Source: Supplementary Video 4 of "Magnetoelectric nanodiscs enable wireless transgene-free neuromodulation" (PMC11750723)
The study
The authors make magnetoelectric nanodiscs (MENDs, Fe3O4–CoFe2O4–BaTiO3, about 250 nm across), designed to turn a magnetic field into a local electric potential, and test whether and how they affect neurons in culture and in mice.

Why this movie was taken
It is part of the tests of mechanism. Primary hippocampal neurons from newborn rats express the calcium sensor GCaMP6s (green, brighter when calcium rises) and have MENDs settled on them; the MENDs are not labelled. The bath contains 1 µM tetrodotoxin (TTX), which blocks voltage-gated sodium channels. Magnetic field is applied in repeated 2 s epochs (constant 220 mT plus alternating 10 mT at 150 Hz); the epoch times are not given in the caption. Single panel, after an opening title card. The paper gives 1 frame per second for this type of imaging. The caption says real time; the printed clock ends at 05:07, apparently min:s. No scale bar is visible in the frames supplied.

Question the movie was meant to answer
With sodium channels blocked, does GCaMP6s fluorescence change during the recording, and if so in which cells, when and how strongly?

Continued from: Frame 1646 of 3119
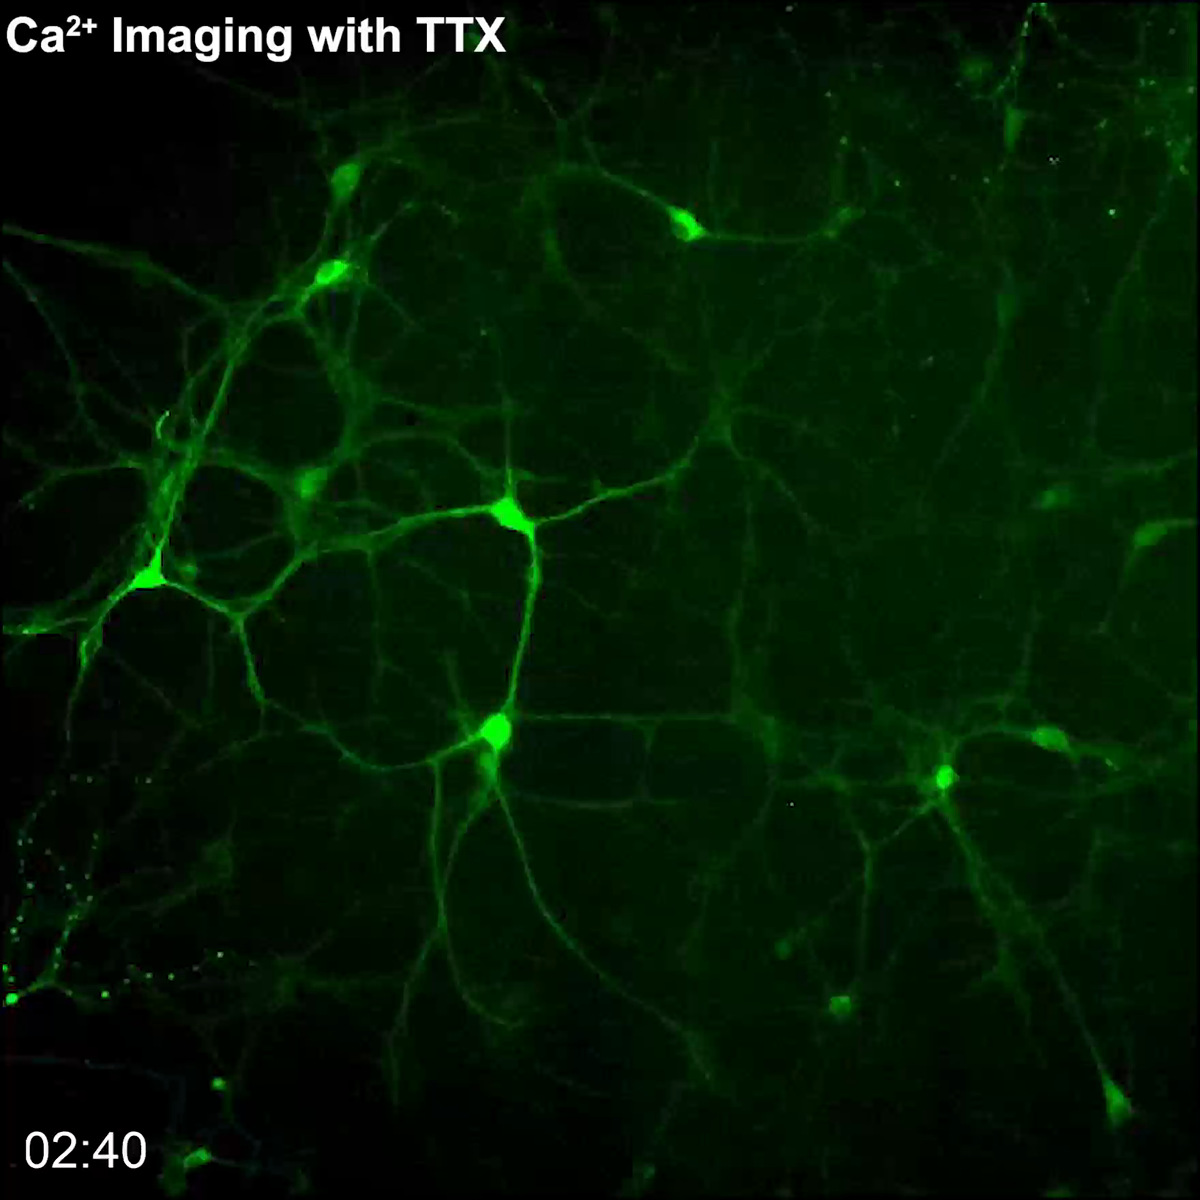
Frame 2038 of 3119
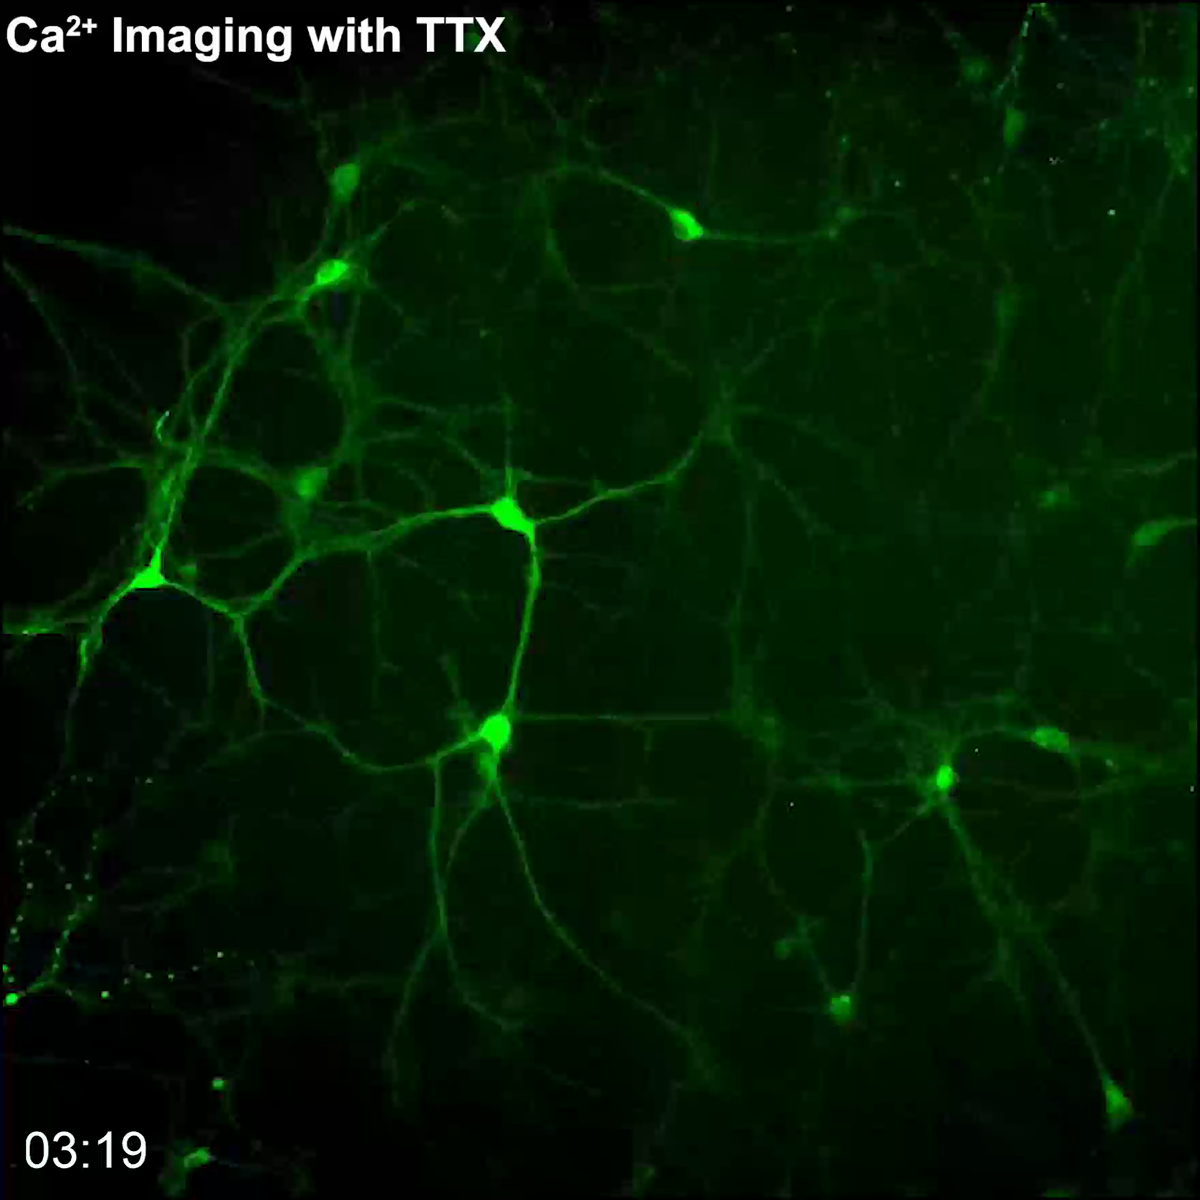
The neurons keep producing small shared calcium rises from clock 02:40 to 03:19, with no field label. After a quiet start, GCaMP6s brightens together in the central pair's dendrites, the lower-right neuron and the upper-left somata at about 02:47–02:50, 02:57–02:58 and 03:10, by roughly 30–50% in the dendrites, and fades within about three seconds each time. The rounded cell near the lower-right dendrites again follows its own slower rhythm, rising near 03:03 and more strongly around 03:12–03:18.

Between events the dendrites return to the same baseline, so pumps and exchangers keep pace. The dendrites remain smooth and continuous, with no lasting overload more than a minute after the 01:58 epoch, which makes lasting membrane damage by the MENDs unlikely.

These repeated unmarked events weaken the field link at 01:58: with a shared rise every ten to twenty seconds, one may fall inside an epoch by chance. Only its somewhat greater size still favours the field.

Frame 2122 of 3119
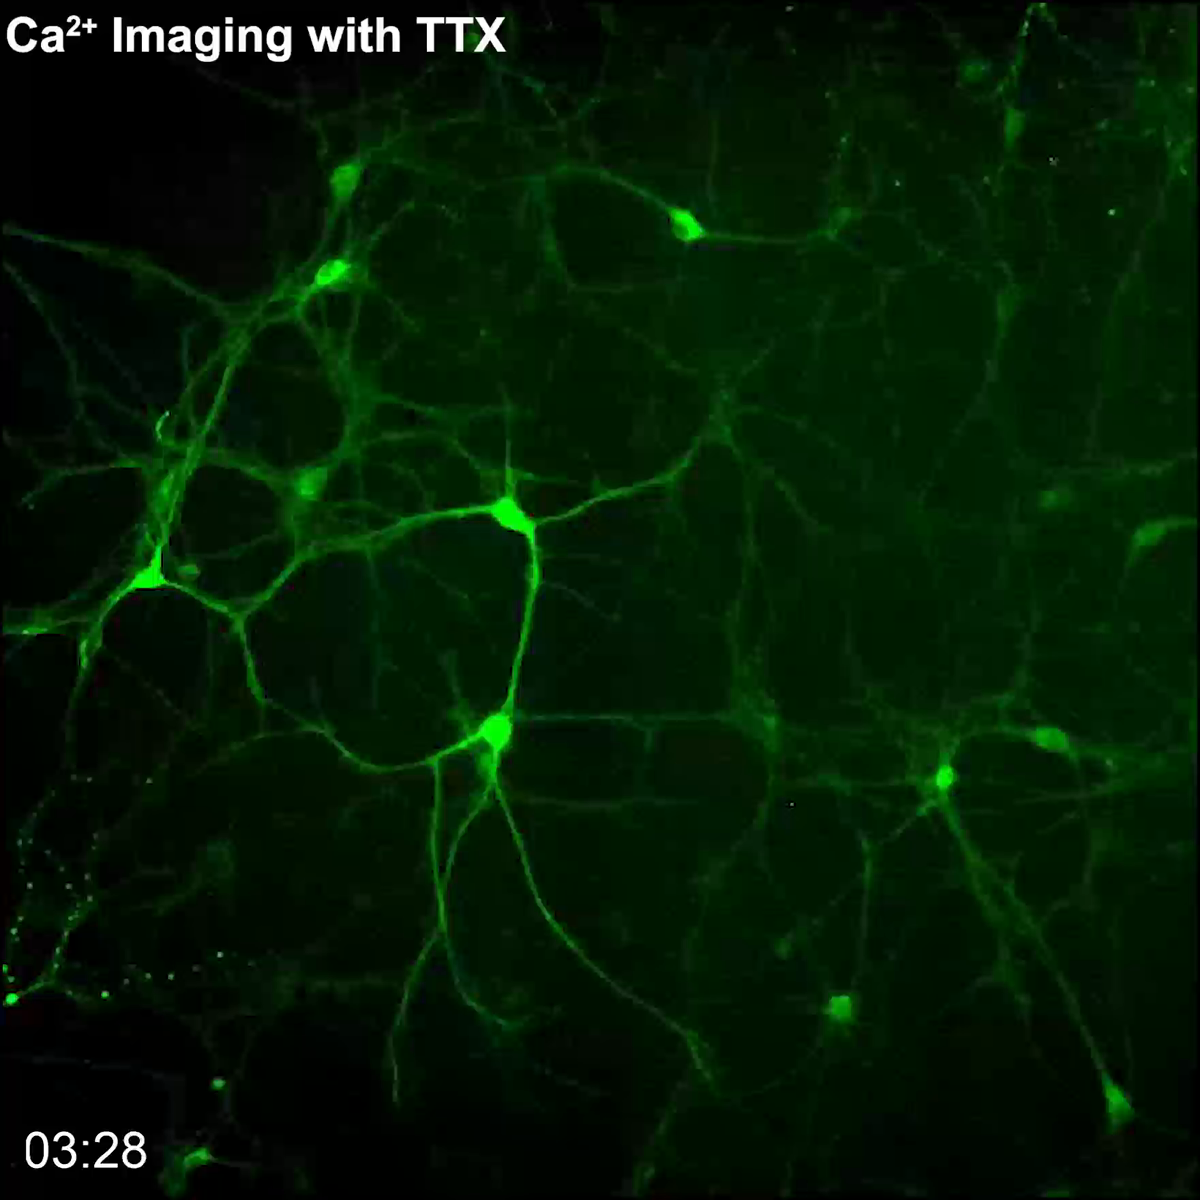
The neurons make another brief shared calcium rise with no field label. Around clock 03:20–03:21, GCaMP6s brightens by about two thirds in the long dendrites below the lower central neuron, and by about 40% in the lower-right soma and an upper-left soma, with a weaker rise in somata near the opposite edge. It falls back within two to three seconds in the dendrites, then stays low to 03:27. The quick rise and decay fit a short calcium entry cleared by pumps and exchangers, and the spread across the culture makes it one more of the spontaneous events, stronger than the last few.

At 03:28, just before any label is seen, the same dendrites brighten again by about 40%, with a small gain in an upper-left soma. The beaded processes stay unchanged and sharp, so this looks like the start of a new shared rise rather than a focus change. The rounded cell near the lower-right dendrites has been brightening on its own since about 03:25.

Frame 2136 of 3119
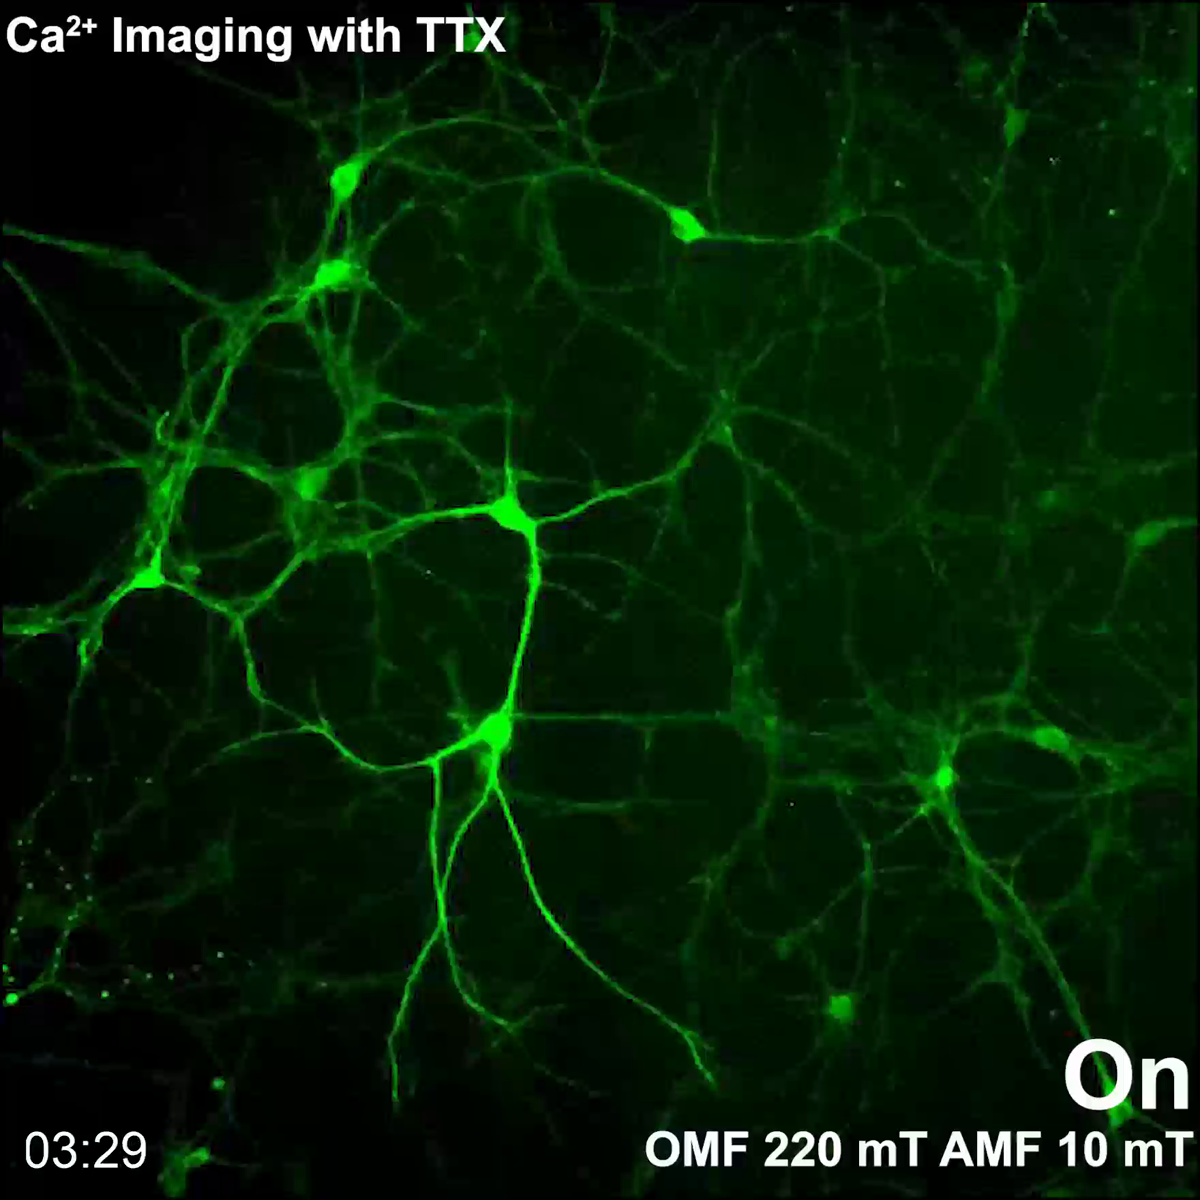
The neurons raise calcium together at another marked field epoch, about 90 s after the last. The long central dendrites have already gained about 40% in the calcium image on which the label appears at 03:28; one second later their GCaMP6s is about two and a half times its resting level, an upper-left soma has doubled, and fine neurites brighten across the culture, including those around the lower-right dendrites. With TTX present, the shared onset fits local depolarisation by MENDs opening voltage-gated calcium channels, or direct calcium entry, though the route is not shown.

Three labels have now each been followed within about three seconds by a shared rise, but unmarked rises are common enough here that chance is not excluded. The onset also slightly precedes the printed label, within the one-second precision of images and label, so it cannot be ordered against the field. The beaded processes keep their brightness and sharpness, so a magnet-driven focus shift is unlikely. Size and duration will say more than timing.

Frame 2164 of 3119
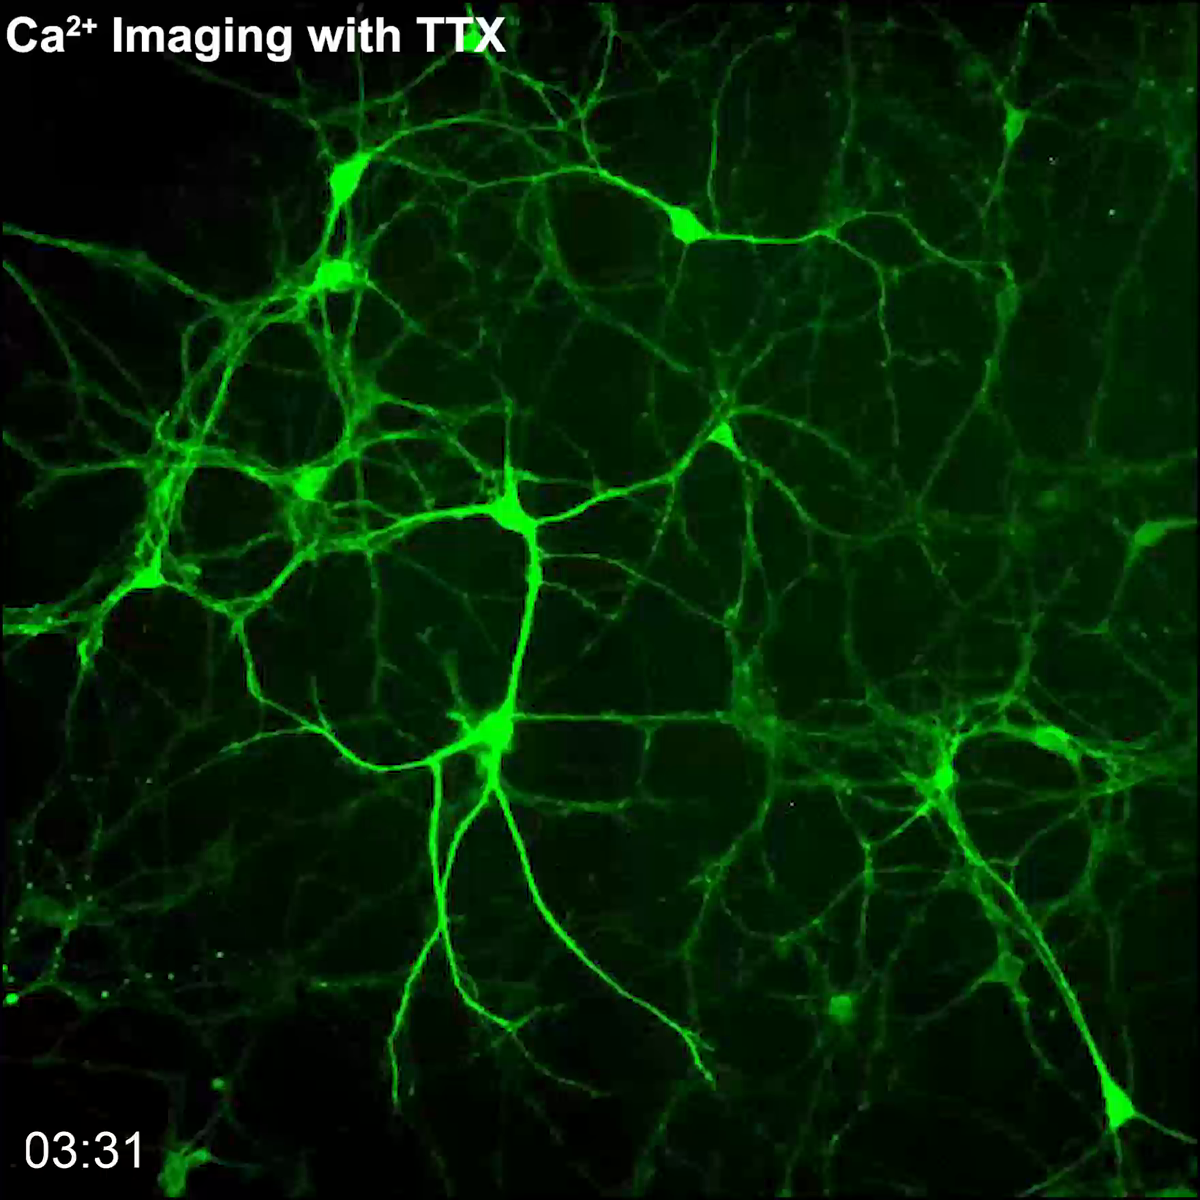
The neurons keep gaining calcium through the field epoch and are brightest just after it ends, so the expected decay has not begun. The central dendrites and one upper-left soma lead, with GCaMP6s already near the brightest of their earlier rises by 03:30. Other cells follow a second or two behind: by 03:31, when the field label has gone, another upper-left soma, the dim neuron to the right of the central pair and the lower-right dendrites step up together. The lower-right soma was partly hidden by the label, so its dendrites are the better guide.

Calcium entering throughout the 2 s epoch would add up faster than pumps and exchangers remove it, and GCaMP6s lags that entry. Depolarisation outlasting the field, or store release, could also add to the late step. The lag between cells suggests that the leading neurons recruit the others, or that each needs a different time to reach threshold.

The earlier transients were already falling two to three seconds after onset; this one is still climbing, which sets it apart from them. The beaded processes change little and stay sharp, so focus does not explain it.

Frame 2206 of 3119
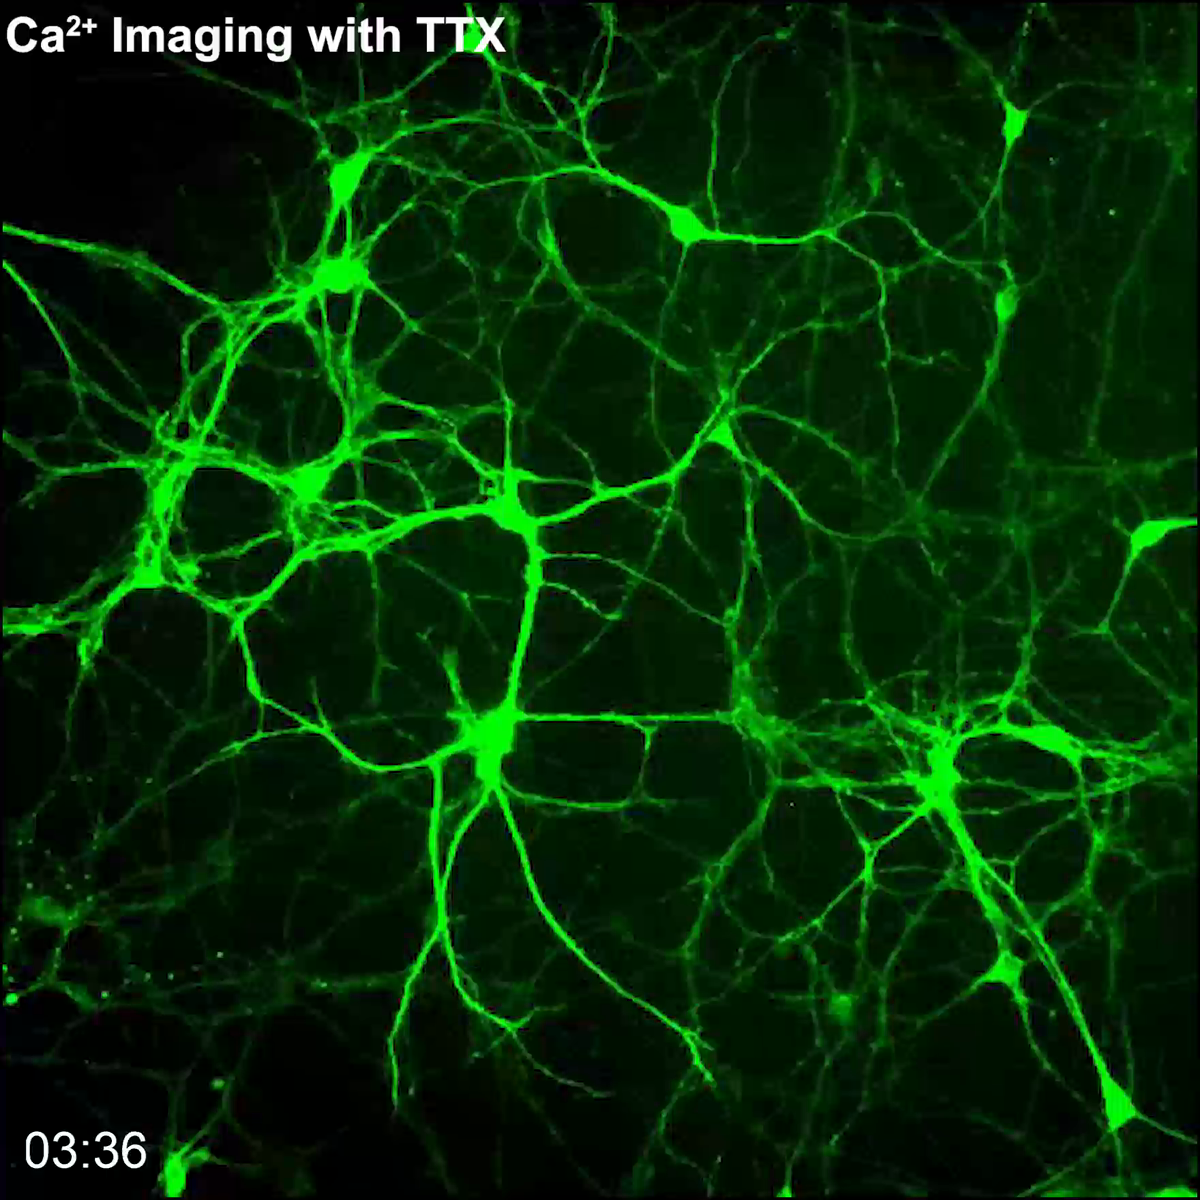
The neurons keep gaining calcium for about five seconds after the field label disappears, and more cells join. From clock 03:31 to 03:36, GCaMP6s climbs step by step in the upper-left somata and dendrites and around the lower-right dendrites. The neuron at the right edge, a small soma near the upper right and a cell beside the lower-right dendrites, all faint at first, become bright; these late joiners reach half of their rise three to four seconds after the central dendrites, and the upper-left bundle of processes about six seconds after. By 03:36 many cells are brighter than in any earlier event.

Entry confined to the 2 s epoch plus sensor lag, which I proposed in the last note, cannot explain so long a climb. The field may start a depolarisation that outlasts it, holding open calcium channels or NMDA receptors that TTX spares, with store release possibly adding. Spread by glutamate would fit the late recruitment, as would residual spikes if the block is incomplete.

Focus drift is no longer a serious rival: the beaded processes brighten only slightly, with the surrounding haze, and stay as sharp as before. The rounded cell near the lower-right dendrites fades a little on its own rhythm.

